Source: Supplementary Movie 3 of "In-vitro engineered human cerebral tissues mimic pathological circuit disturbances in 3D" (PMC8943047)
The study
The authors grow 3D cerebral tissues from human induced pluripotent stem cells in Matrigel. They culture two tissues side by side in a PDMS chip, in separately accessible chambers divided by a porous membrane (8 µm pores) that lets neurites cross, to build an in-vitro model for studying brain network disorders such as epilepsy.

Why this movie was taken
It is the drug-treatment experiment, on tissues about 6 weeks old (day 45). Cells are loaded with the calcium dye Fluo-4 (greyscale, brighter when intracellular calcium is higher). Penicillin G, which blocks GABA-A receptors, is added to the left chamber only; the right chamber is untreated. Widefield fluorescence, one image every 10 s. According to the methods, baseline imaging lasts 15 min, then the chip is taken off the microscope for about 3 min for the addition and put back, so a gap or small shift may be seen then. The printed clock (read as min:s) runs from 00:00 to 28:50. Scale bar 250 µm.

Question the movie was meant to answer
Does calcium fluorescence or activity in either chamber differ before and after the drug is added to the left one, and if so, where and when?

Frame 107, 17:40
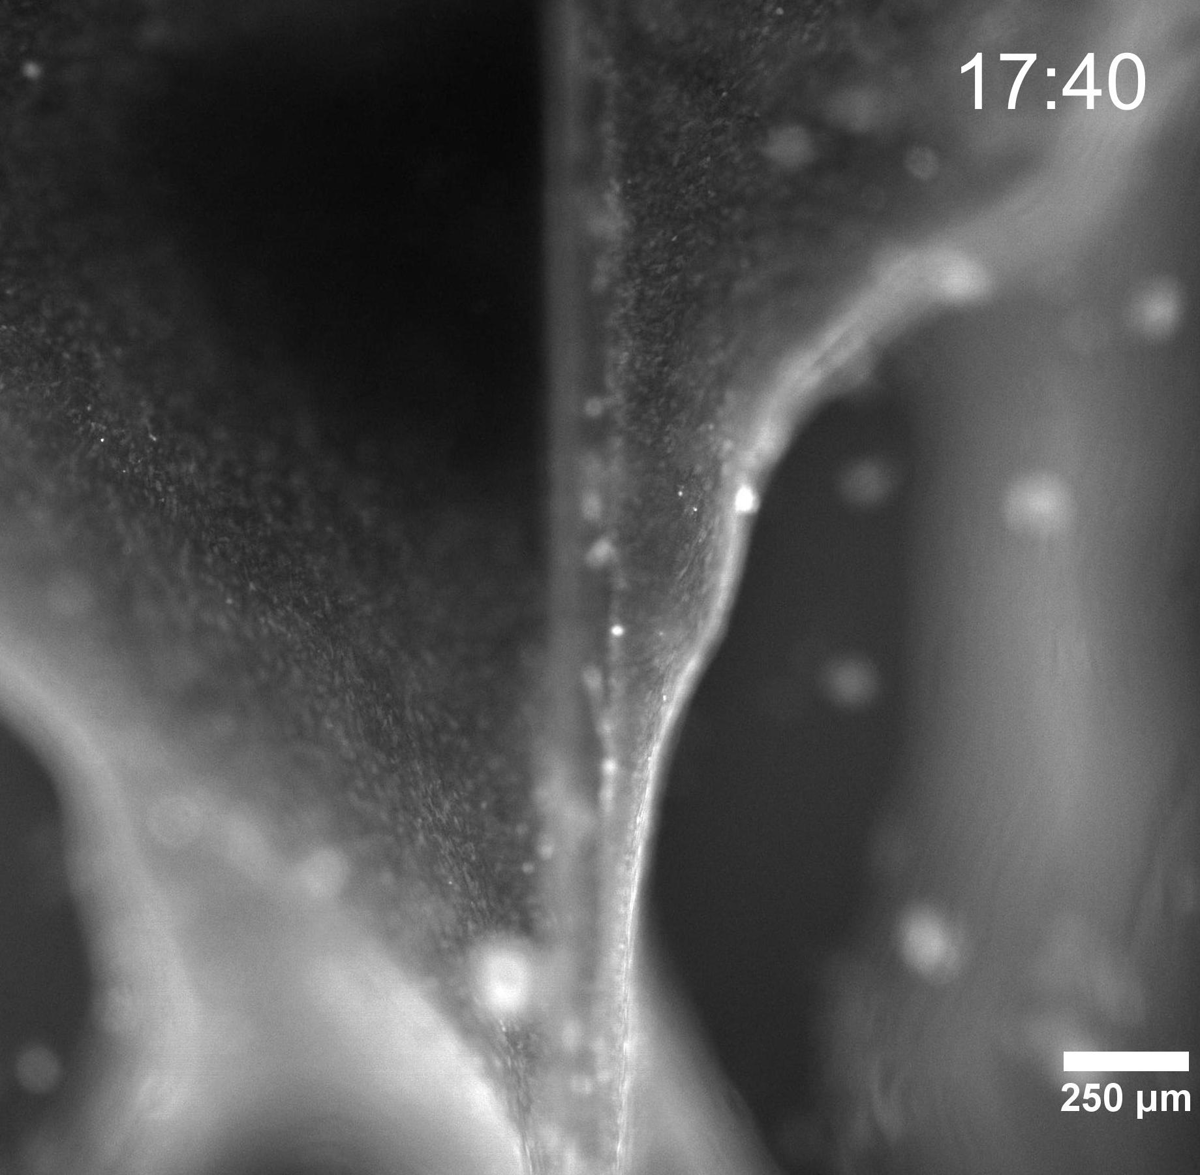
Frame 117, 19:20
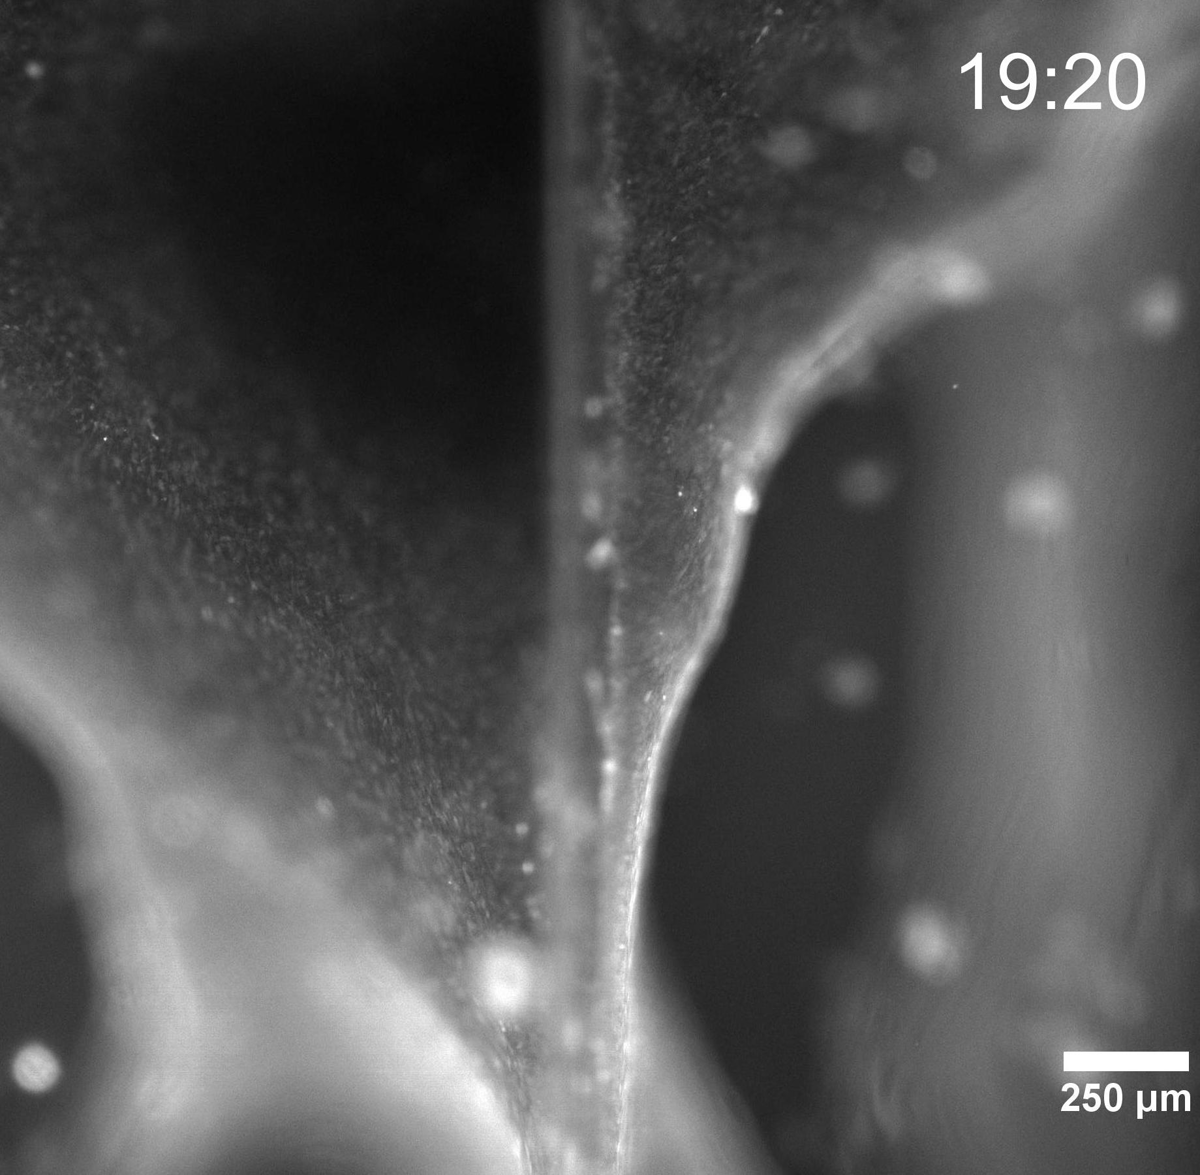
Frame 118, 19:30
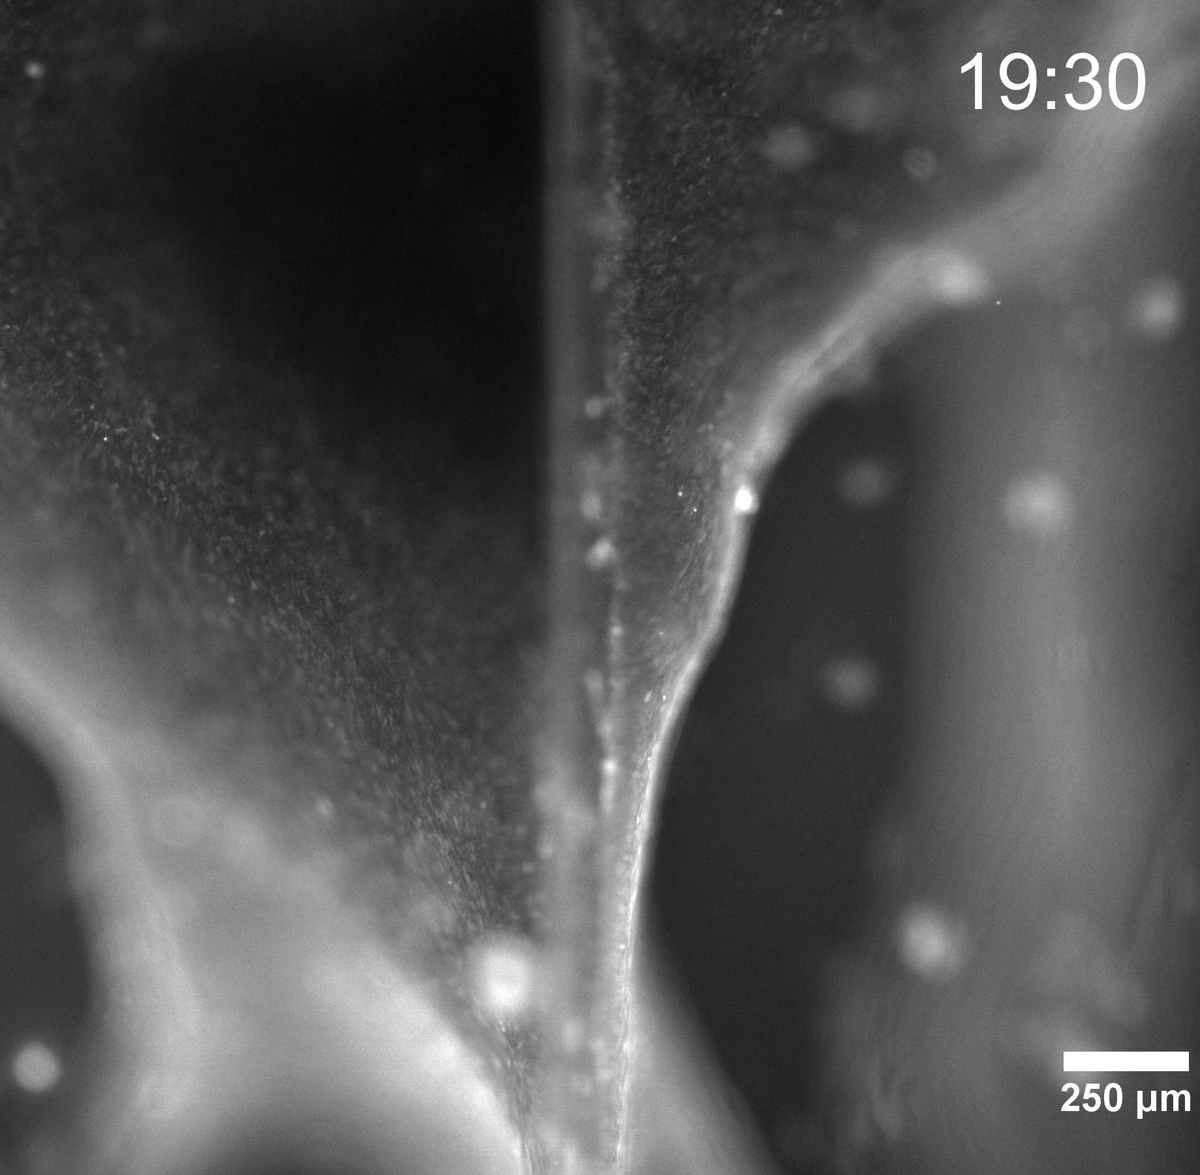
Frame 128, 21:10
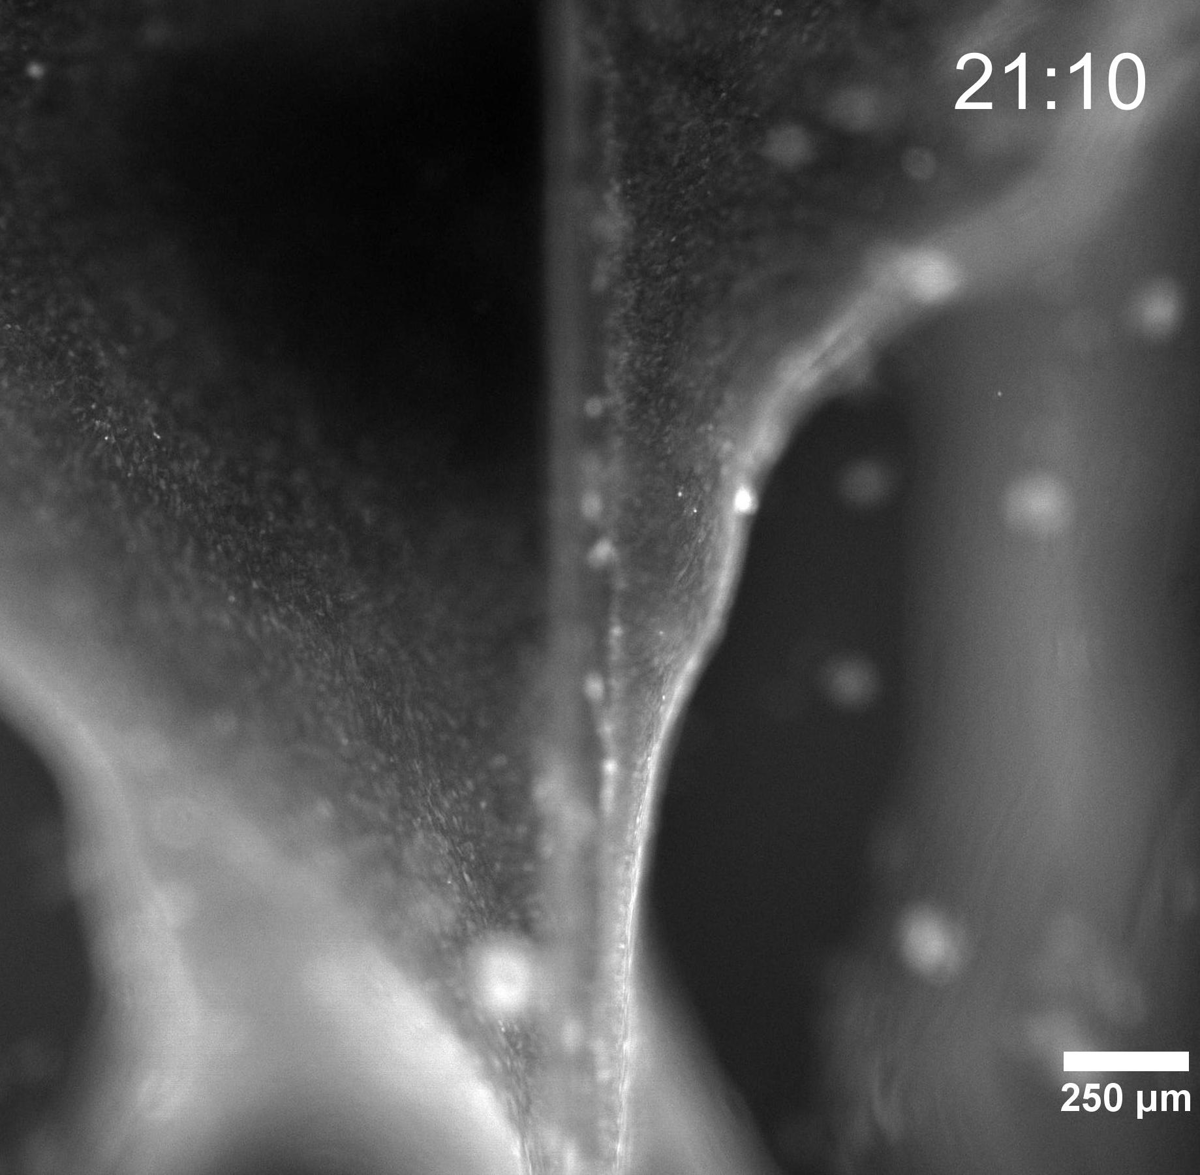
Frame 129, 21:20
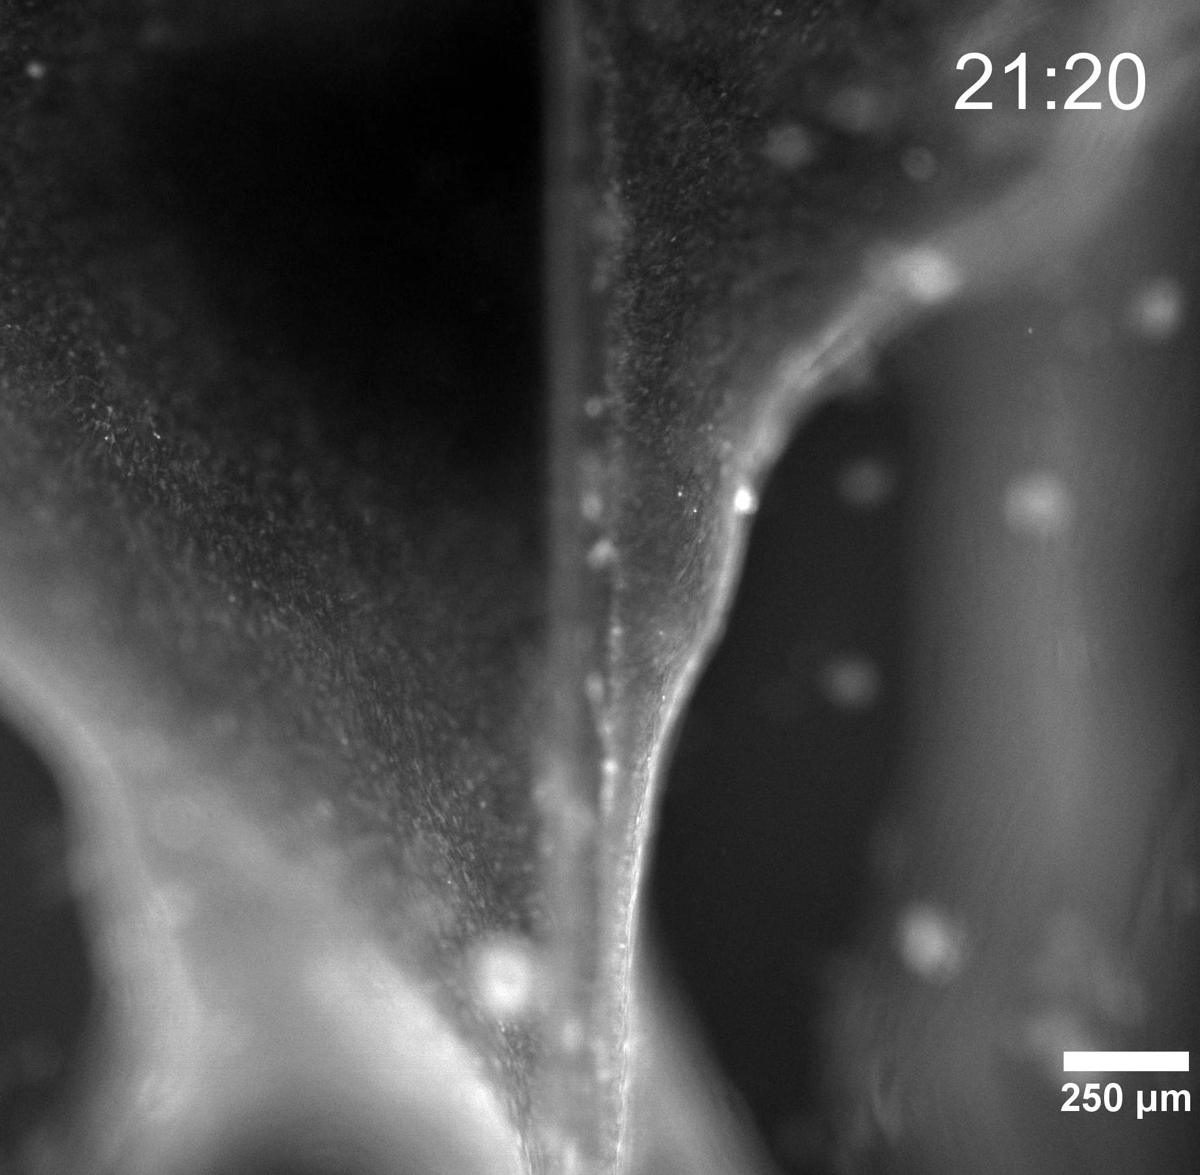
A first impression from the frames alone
Separate rounded bodies take turns giving slow, large calcium rises. Blurred round bodies light one after another: on the slope at 17:40, at the lower left edge at 18:50, in the dark space at 19:20, on the upper border at 20:30, in the left part of the tissue at 24:20, and in the dark space higher up at 25:30. Most last tens of seconds, stay in place and rarely overlap. Some lie outside the visible tissue, which makes synaptic drive an unlikely cause for them. Loose or surface cells with slow transients could be stressed cells, glia or progenitors responding to ATP, osmotic change or the added salt. This would be a drug-chamber response separate from network disinhibition, and it may make up much of the left chamber's increased event count.

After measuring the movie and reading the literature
One-time calcium flashes after penicillin, possibly dying cells
After concentrated penicillin was added, seven measured blurred bodies in the treated chamber each brightened once for some tens of seconds and then became dimmer than just before, which could mean cells overloading with calcium and bursting, although no test of cell death was made.

Cell death cannot be tested in this movie: there is no membrane dye, vehicle, salt-matched control or blocker. One test also went against specificity: falls below the starting level were as common among detected events outside the left chamber (19 of 44) as inside it (19 of 40). What follows is a preferred reading, about 55%, of seven bodies in one chip.

The blurred bodies are real. After correcting display rescaling and subtracting each disc's surroundings, seven discs peak at frames 113, 113, 117, 121, 124, 146 and 154. The strongest rise from about 21 to 125, 4 to 69 and 20 to 75 units, against noise below one unit. Four (a, c, d, h) keep a 42-45 pixel diameter and nearly fixed centre, which argues against particles crossing focus; b, e and g are less clean.

Seven of seven flash once and are dimmer 8-18 frames later than just before. Five of seven also fall below their level at frames 75-84; e merely returns to it and g stays slightly above. A minutes-long accelerating climb was fitted in one body only. Drift-following traces repeat the short-term trough, but lasting loss is unresolved in c, d and h. Two other left-chamber bodies differ: the one listed at 17:40 fires repeatedly and another just brightens slowly.

A calcium surge followed by dye loss is a known sign of a cell losing membrane integrity: Fluo-4 cells killed by a bacterial toxin show it (PMC11633230), and excitotoxic neurons fail one at a time (PMC9313431). The dose makes damage plausible: 100 mg/ml penicillin sodium salt replaced part of the chamber volume, about 270 mM before dilution. This cause is inferred. Other evidence weakens it: one similar dimming event in the untreated chamber after handling, undershoots in drug-free Movie 1, and only 46 usable baseline frames. Recoverable stress or glial transients remain the main rival, about 28%.

'Taking turns' is loose: five of seven peaks fall within 12 frames (post hoc p 0.013), with no spatial order. The first reader's idea that these bodies inflate the paper's event count is not supported: Fig. 3d shows no analysed cells where a-e and g flash. The opened text and figures do not describe the flashes. What is left as new is only the setting. A membrane-impermeant death dye with matched sodium chloride would decide it.

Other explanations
1. Slow, recoverable or calcium-clearing transients in stressed cells, glia or progenitors answering ATP, osmotic change or salt (about 28%). For: tens of seconds, asynchronous; e and g return to, not below, their frames 75-84 level; a drop can also be calcium falling under a raised plateau. Against: no refiring in 7 of 7; a, b, c, d, h fall below both earlier levels.
2. Loose or defocused cells moving, detaching or crossing focus (about 8%). For: tissue drifts 12-15 px; b, e, g are not clean in size/centre. Against: a, c, d, h keep 42-45 px diameter and nearly fixed centres.
3. Synaptic/network disinhibition (about 5% for these seven). For: (326,870) repeats. Against: single asynchronous events, some in dark space apart from visible tissue. Not tested pharmacologically.
4. Handling or dye-loading damage rather than penicillin (about 3% as sole cause; may add to the preferred reading). For: untreated-chamber event soon after handling.
5. Display rescaling or spliced frames (about 1%). For: steps lie at or within two frames of the peaks of a, g and c. Against: local ring subtraction; b, d, e, h peak away from steps.

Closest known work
Nearest opened: PMC11633230 (passages). Fluo-4 HeLa cells infected with Bordetella: calcium rise, blebbing, then Fluo-4 decrease read as membrane permeabilisation. Same optical sequence; different cells, trigger and slower; there with a permeability dye, here without.
PMC9313431 (opened, passages): glutamate-treated cortical neurons lose calcium control at stochastic individual times; some lyse and lose indicator. Same cell-by-cell timing; different stimulus, 4-min imaging.
Not opened, listing only: PMC5919969 (single calcium elevation before keratinocyte cornification), PMC5682879 (death and lysis separable in pyroptosis), PMC11757794 (hyperosmotic apoptosis in oocytes).
Left as new: only the setting, one chip of human cerebral tissue after penicillin. Nine searches (26-29, 32-35, 38) found no such report.

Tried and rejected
Against my reading: (1) undershoot over 10% in 19 of 40 left and 19 of 44 other events, so not specific; (2) drug-free Movie 1 undershoots in 3 of 14 top events; (3) e and g do not fall below their frames 75-84 level; (4) drift-following traces later recover in c, d, h, where the tracker slid about 15 px on to neighbouring tissue, so unresolved; (5) b, e, g less stable in size or centre; (6) peaks of a, g, c are at or near rescaling steps and c touches 254; (7) untreated-chamber event; (8) accelerating rise fitted in a only.
Rejected: spatial wave (p 0.61); second firing of a (centre offset); focus-crossing for a, c, d, h; the 17:40 body as the same class (it repeats); these bodies driving the paper's event count (Fig. 3d).
Not run or not possible: death dye, vehicle/salt/osmolarity controls, tetrodotoxin, apyrase; a blind per-body count of discs that never flash.

